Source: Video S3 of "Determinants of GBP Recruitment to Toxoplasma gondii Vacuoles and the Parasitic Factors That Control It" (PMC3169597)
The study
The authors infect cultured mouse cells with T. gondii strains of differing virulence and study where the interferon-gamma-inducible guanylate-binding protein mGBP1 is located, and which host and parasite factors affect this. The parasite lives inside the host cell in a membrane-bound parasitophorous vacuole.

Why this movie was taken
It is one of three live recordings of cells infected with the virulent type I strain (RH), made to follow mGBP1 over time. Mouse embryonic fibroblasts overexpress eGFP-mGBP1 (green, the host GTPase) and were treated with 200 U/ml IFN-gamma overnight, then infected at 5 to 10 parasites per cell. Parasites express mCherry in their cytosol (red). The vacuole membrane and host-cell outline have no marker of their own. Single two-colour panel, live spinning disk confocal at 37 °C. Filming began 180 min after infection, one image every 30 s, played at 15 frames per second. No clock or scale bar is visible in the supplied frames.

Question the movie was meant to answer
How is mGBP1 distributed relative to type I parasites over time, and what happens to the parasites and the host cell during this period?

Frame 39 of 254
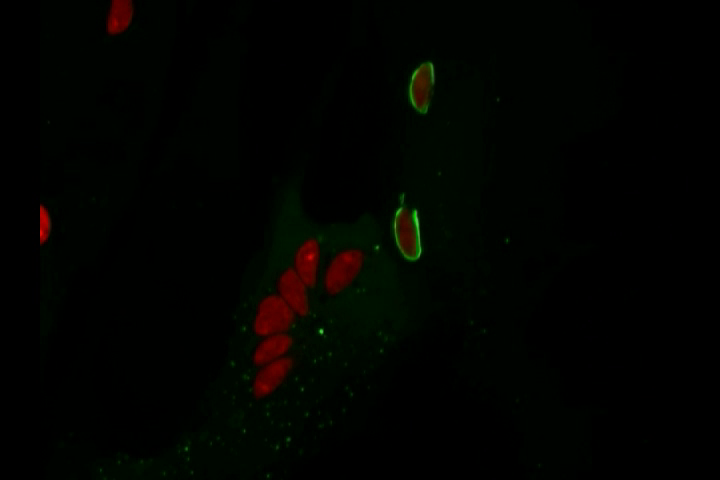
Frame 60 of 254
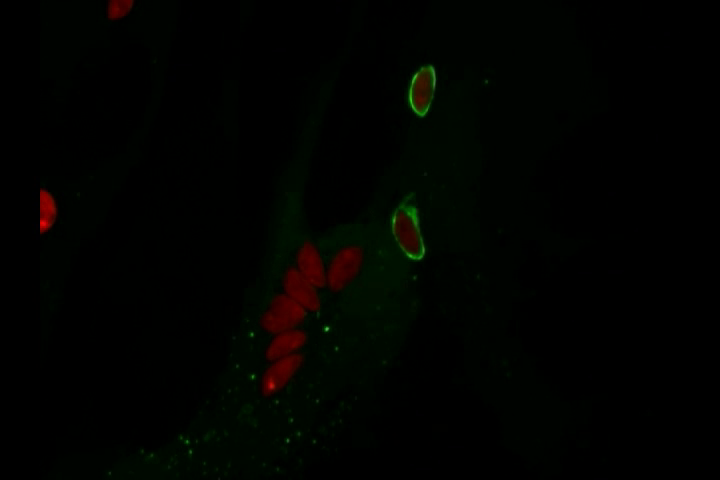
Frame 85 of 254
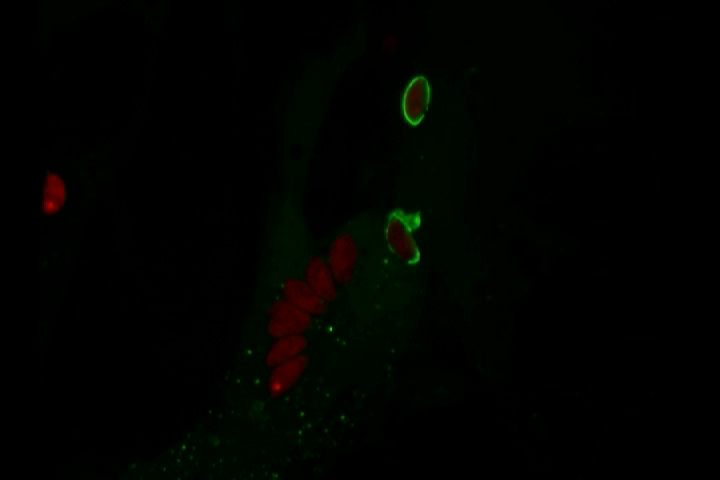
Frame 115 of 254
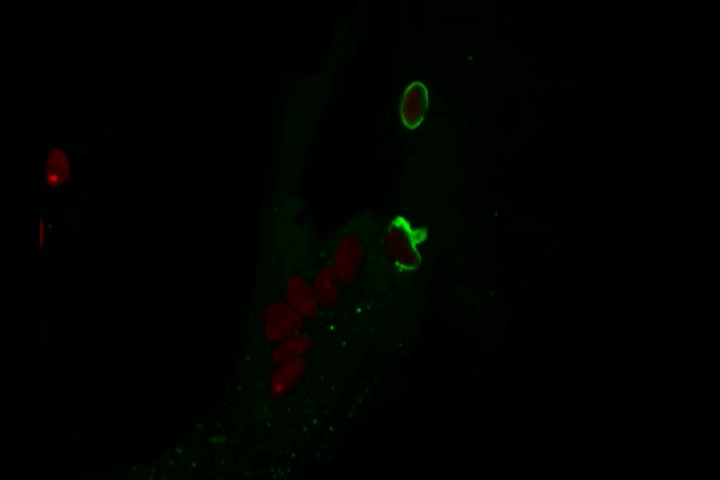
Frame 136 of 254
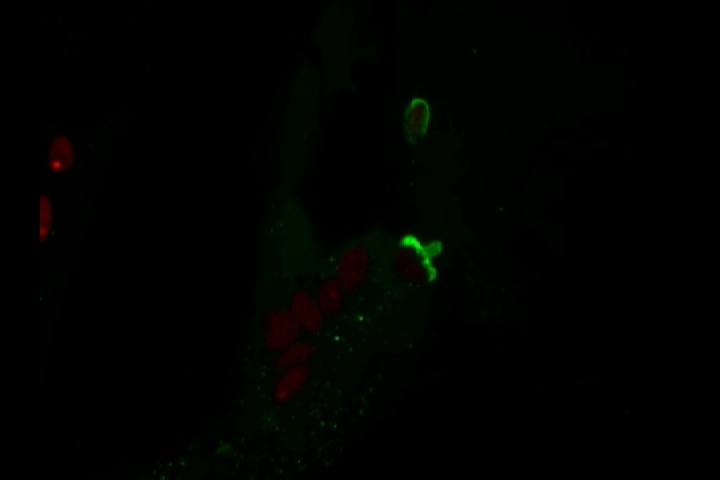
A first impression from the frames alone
An mGBP1 coat opens at one pole and slowly peels to one side, leaving its parasite beside the collapsed coat. Frames show a nearly closed shell opening at one pole (about frame 23), forming a folded lobe (61-85), losing the flank facing the six residents (85-136) and condensing into a compact mass (149-219). The parasite's mCherry profile lies outside this mass. Known work describes IRG-ring rupture as a breach that widens within minutes; this takes over an hour. The coated membrane may be stripped off slowly, leaving a parasite partly naked in the cytosol but not promptly lysed. That would be a slow counterpart of the abrupt exits in the companion recordings. Protein clustering or rotation could mimic part of it.

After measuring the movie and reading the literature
Host protein coat slowly peels off one parasite
Around one Toxoplasma parasite, the shell of host defence protein opens at one end, loses one side and folds into a clump over more than an hour, while the parasite stays beside it, rounds up and shows no sudden loss of its red protein.

The tests that would settle cause cannot be run: these files hold no vacuole-membrane marker, z-stack or viability reporter. What follows rests on 1 of 5 coated vacuoles followed in three movies.

Interferon-treated mouse cells coat some Toxoplasma vacuoles with mGBP1. The lower coat in this movie comes apart slowly, as the first reader described. A gap forms at its upper pole, nicked by frame 17 and clear by 27. A tail and a lobe grow from the free edge (2, 12). The gap narrows again near frames 50-73 as the lobe folds, so opening is not steady (10). Then one flank disappears: uncovered rim rises from 0.02 to 0.62 between frames 84 and 144, about 30 minutes, while the neighbouring coated vacuole stays at or below 0.05 from frame 37 to 228 (34). The coat condenses beside the parasite, and this layout holds across two focus or intensity steps (30). Meanwhile the parasite's aspect ratio falls from about 2.4 to 1.4; the still-coated parasite remains longer (19).

Some measurements cut against a simple story. Total coat signal halves and then doubles, so a folding sheet of fixed content is not shown, and fresh recruitment is possible (34). Parasite mCherry shows no abrupt loss against uncoated residents (19), but against the other coated parasite it falls from 1.07 to 0.63 before partly recovering, in part through focus (19, 34). Late red is a few grey levels. Green exclusion is weak evidence after compression (31).

The companions differ: all 3 coated parasites there leave within one or two frames (22, 23, 31). This one never glides. I therefore favour slow vacuole disruption with coat retraction (about 60%) over slow active escape (about 7%). mGBP1 segregating on a closed membrane (about 25%) is not excluded. That membrane leaves with the coat, and that the parasite is naked or viable, is inference.

The source paper already states the core: citing this video, it says some type I parasites 'stripped off mGBP1 and resided within the same cell' (14). Figures 1, 4, 5 and S1 show nothing of this event (15, 35, 36, 38). Nearest outside it, Irga6 rings on type II vacuoles breach at one point and widen in about five minutes until the coat sits at one pole; those parasites are permeable 20-40 minutes later (20). mGBP2 vacuoles disrupt right after rounding (21). GBP2 shedding has been filmed under iNOS inhibition (28). A classic paper on membrane stripping could not be opened (37).

What remains new is small: the pace, the lateral folding and the late rounding in a single type I vacuole.

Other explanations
1) Coat clusters or segregates on a still-closed vacuole membrane (about 25%). For: no membrane marker, uncovered side gains no mGBP1, mGBP1 can be recruited anew into the mass (signal rises 48k to 86k; 34). Against: tail and lobe project off the vacuole. Not excluded. 2) Rotation or coat still enclosing the parasite out of plane (about 8%). For: single plane, pole gap re-closes f50-73, upper/resident red shows focus change (19). Against: layout same across both steps (30); upper ring intact on the same test (34). 3) Slow active escape, the authors' general reading (about 7%). For: three fast exits in companions (22, 23). Against: no gliding; rounding instead of elongation. 4) Bleaching or threshold alone: rejected, because the mass brightens as the flank goes and the upper ring persists (27, 34).

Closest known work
Nearest: PMC3169597 (source, passages opened): states that type I parasites strip off mGBP1 and stay in the cell, citing this movie; left as new are pace, geometry and rounding in 1 vacuole. PMC2629126 (passages opened): Irga6 rings on ME49 vacuoles breach at one point, widen over about 5 min, usually ending at one pole; parasite rounds shortly before and reverts afterwards, is permeable within 20-40 min. Same geometry; here mGBP1, RH, flank loss about 30 min (55+ min from pole opening), rounding later and not reversed by f204. PMC4786432 (passages opened): mGBP2 vacuoles round and immediately disrupt, then mGBP2 loads the parasite; not seen here. PMC10973475 (passages opened): time-lapse of parasites shedding GBP2 from the vacuole, type II, macrophages, only with iNOS inhibited, 20-min frames. PMC6974569 (passages opened): mGBP7 enters the parasite. PMC7004510 (passages opened): review, vesiculation exposes the parasite. PMC3635975: listing only. PMC2118399 (Ling 2006, membrane stripping in macrophages): attempted, not in the open collection (37), so unread.

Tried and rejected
Withdrawn from the first draft: that coat signal is conserved (it halves, then doubles; 34), and that mCherry is plainly retained (relative to the upper parasite it dips to 0.63; 34). Rejected: bleaching as sole cause, duplicated frames (27), section-plane shift as sole cause (30, 34). Rim tests against the upper vacuole fail before f28 (its ring was forming) and briefly at f127-135 (reads 0.97 because the upper ring dims; 27), so a cytosol-based test was used instead (34). Tracking of the lower parasite stops at f237. Resident regions merge after about f60, so the resident red value is a population median. Six literature searches in an open-access index are not exhaustive.

